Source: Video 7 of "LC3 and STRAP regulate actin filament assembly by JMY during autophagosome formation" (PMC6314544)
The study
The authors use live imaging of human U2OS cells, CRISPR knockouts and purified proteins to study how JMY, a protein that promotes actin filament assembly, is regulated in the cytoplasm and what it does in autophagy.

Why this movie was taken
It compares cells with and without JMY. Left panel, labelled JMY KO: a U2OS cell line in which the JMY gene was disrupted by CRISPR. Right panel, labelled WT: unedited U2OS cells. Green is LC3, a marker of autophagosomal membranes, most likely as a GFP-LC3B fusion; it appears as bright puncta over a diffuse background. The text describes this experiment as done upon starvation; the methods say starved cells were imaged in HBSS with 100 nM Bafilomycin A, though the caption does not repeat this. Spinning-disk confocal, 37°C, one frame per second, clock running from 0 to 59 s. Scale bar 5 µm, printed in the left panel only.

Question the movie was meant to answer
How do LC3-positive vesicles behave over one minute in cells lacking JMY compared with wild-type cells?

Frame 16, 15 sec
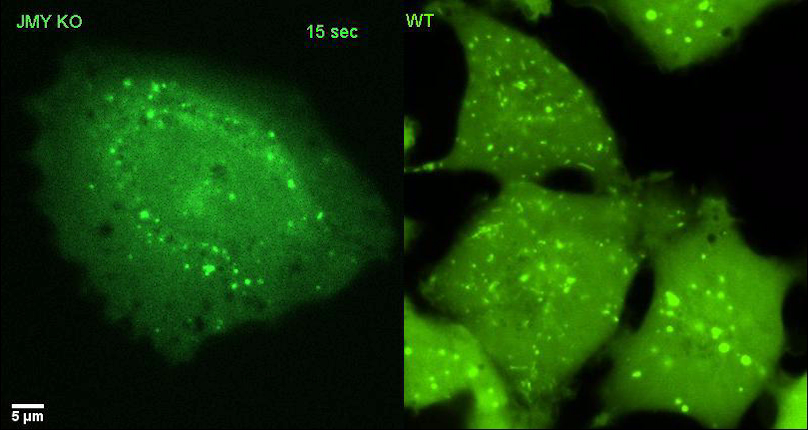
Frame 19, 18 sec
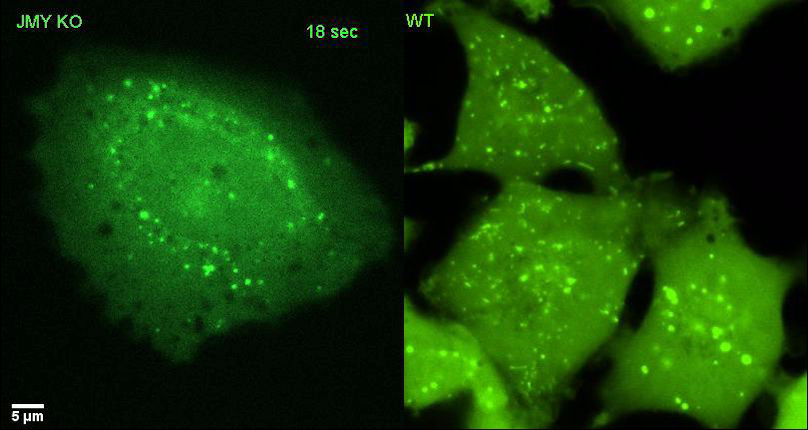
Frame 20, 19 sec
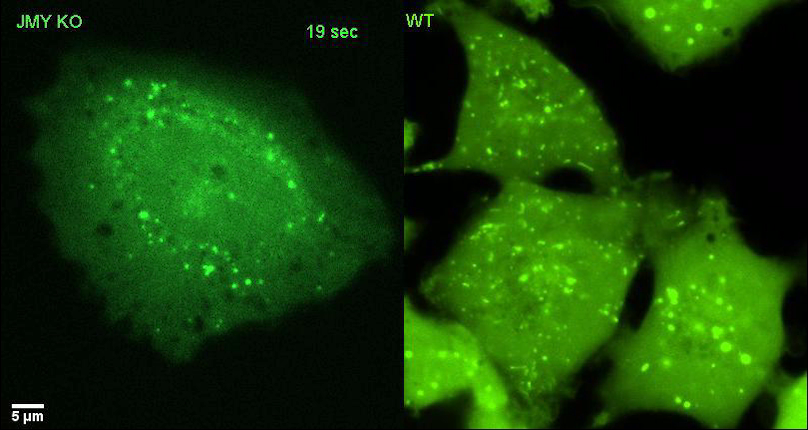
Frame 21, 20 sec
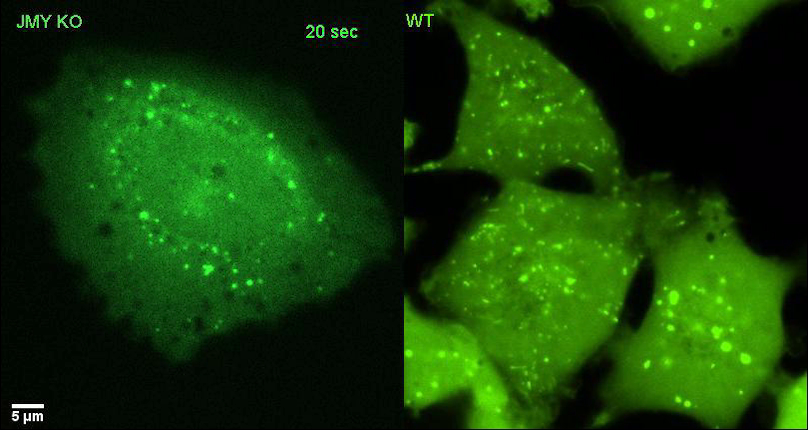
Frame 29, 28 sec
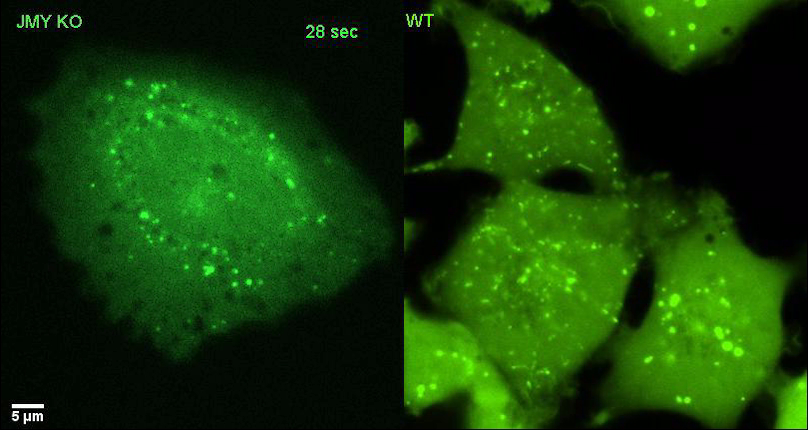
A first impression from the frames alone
An LC3 rod cluster fans out, collapses to a compact patch, then draws out again into one flexible line. Seen: short rods form a fan-like, apparently branched group at about 10-16 s, look more compact at about 35-45 s, and a curved line nearly 3 µm long is present at 50-59 s, bending and straightening without breaking. The site stays put throughout. Established: the related factor WHAMM promotes actin-driven tubulation of autolysosomes, and those reformation tubules are usually described as poor in LC3. Inference: this may be an LC3-bearing tubular compartment that cyclically extends from a fixed site, possibly shaped by JMY actin; the knockout cell shows mostly round puncta. Aligned vesicles on a shared track are an equal alternative.

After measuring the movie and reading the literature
Shifting LC3 cluster beside a vesicle route
In one starved human cell a crowded patch of autophagy membranes changes shape over a minute and a short line appears along a route that other vesicles had just used, but the movie does not show one tube growing and retracting in cycles.

First, what could not be tested: whether the final line is one membrane, what track lies beneath it, and whether JMY or actin drives it. This cell carries only an LC3 label, and the claim rests on one cluster in one cell. A null for chance overlap of paths was not run.

LC3 marks autophagosomal membranes, and in starved U2OS cells these travel, partly by JMY-driven actin according to the paper. The reader proposed that a patch at a wild-type cell's edge is a tubular compartment that repeatedly extends and collapses.

The shapes are real: bristling rods around frames 11-17, a lobed patch at 43-50, a curved 2-3.5 µm line from frame 51. Drift is absent and a periodic brightness step is minor. But no complete cycle is seen. The group is already broad at frame 1, with the same 4.9 µm axis as during the fan, and its signal then falls by 40%.

The route was in use before the line appeared. One spot left along it at 0.44 µm/s, within 0.35 µm of the later line in 8 of 8 frames from 5 to 12, and beaded material extended back along it at frames 24-37. At frames 46-50 an outer body is separate from the patch, and by frame 54 the two are one line. Against a simple arrival, that body first moves away from the patch, from 1.4 to 2.5 µm, and the two line-tracing methods disagree at frame 51. Budding or extrusion is therefore not excluded. Vesicles and short rods sharing a track is the account I favour, at 55%.

Frames 54-60 look continuous, but simulated vesicles up to 0.7 µm apart look equally so. A true LC3 tubule is a serious alternative and would be unsurprising: the paper says JMY and LC3 are occasionally found on tubules, and Video 2 and Fig. S2A show long ones in JMY-overexpressing cells.

Nothing ties the event to JMY. Elongated objects exceed the single knockout cell in 2 of 3 wild-type cells, and the third is as round. Long objects were fewer in the knockout and absent under CK666, which favours the reader's idea, but from single fields with unequal image quality.

The nearest other opened paper, on WHAMM-dependent autolysosome tubulation, concerns another factor and later starvation. What is left as new is a description of one rearranging cluster: real, ordinary, with a small chance of end-to-end joining.

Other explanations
1. A flexible LC3 tubule, possibly pushed out of the patch, present by frame 54 but not shown to cycle (33%). For: smooth taper, puncta-like width, outward first movement at 46-49, long LC3/JMY lines in Video 2. Against: separate maxima at 47-50 with prominence 26-53; Video 2 overexpresses JMY.
2. One branched compartment repeatedly extending from a fixed site, driven by JMY actin (6%). Against: 0 of 1 full cycles; no actin or JMY channel. KO comparison: objects above aspect 2 were 12% in 1 KO cell versus 28, 21 and 8% in 3 WT cells, so 2 of 3 WT cells exceed KO and 1 does not. By a stricter detector, long objects (over 2.5 µm, aspect 2.5) were 1.0 per frame in central WT, 0.25 in KO, 1.25 in untreated Video 6, 0 in CK666: in the direction of the claim, but one or few cells each, different noise and scale, and only 9 objects per frame detected under CK666.
3. Focus change or motion blur of fast spots (6%). For: signal falls more than the whole strip. Against: at 0.2-0.4 µm/s blur within a frame is below 0.5 µm, and the line lasts at least 7 frames.

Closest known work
Nearest: PMC6314544 (source, opened: passages and figures): LC3/JMY tubules and directed LC3 vesicle motion in starved U2OS. Same cells and marker; JMY overexpressed, no extension dynamics described. Left as new: only the description of one cluster and route in one WT cell without added JMY.
PMC6697732 (passages opened): WHAMM and Arp2/3 needed for autolysosome tubules in NRK cells at 8 h starvation; related factor, tubules shown with LAMP1 beside LC3, later time.
PMC4967107 (passages opened): review; early autophagosomal structures move along microtubules.
PMC4532831 (abstract only): JMY binds LC3 and acts at autophagosomes.
PMC9806675 (abstract only): starvation tethers SNX1 endosomal tubules to ER.
PMC4991497 (abstract only): ATG9 membranes tubulate and divide in starvation.

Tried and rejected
First cluster segmentation leaked into the cell edge and was discarded; fixed-ROI version used. Drift ruled out. Brightness step every 13 frames judged harmless to shape. Bead-versus-rod simulation could not separate spacings below about 0.8 µm. WT degraded toward KO contrast kept the central cell's excess (28% above aspect 2), but the third WT cell is as round as KO, so no genotype claim. CK666 comparison confounded by cell, scale and few objects. No search hit described this event. My earlier statement that two bodies simply converged is narrowed: the outer one first moves away.

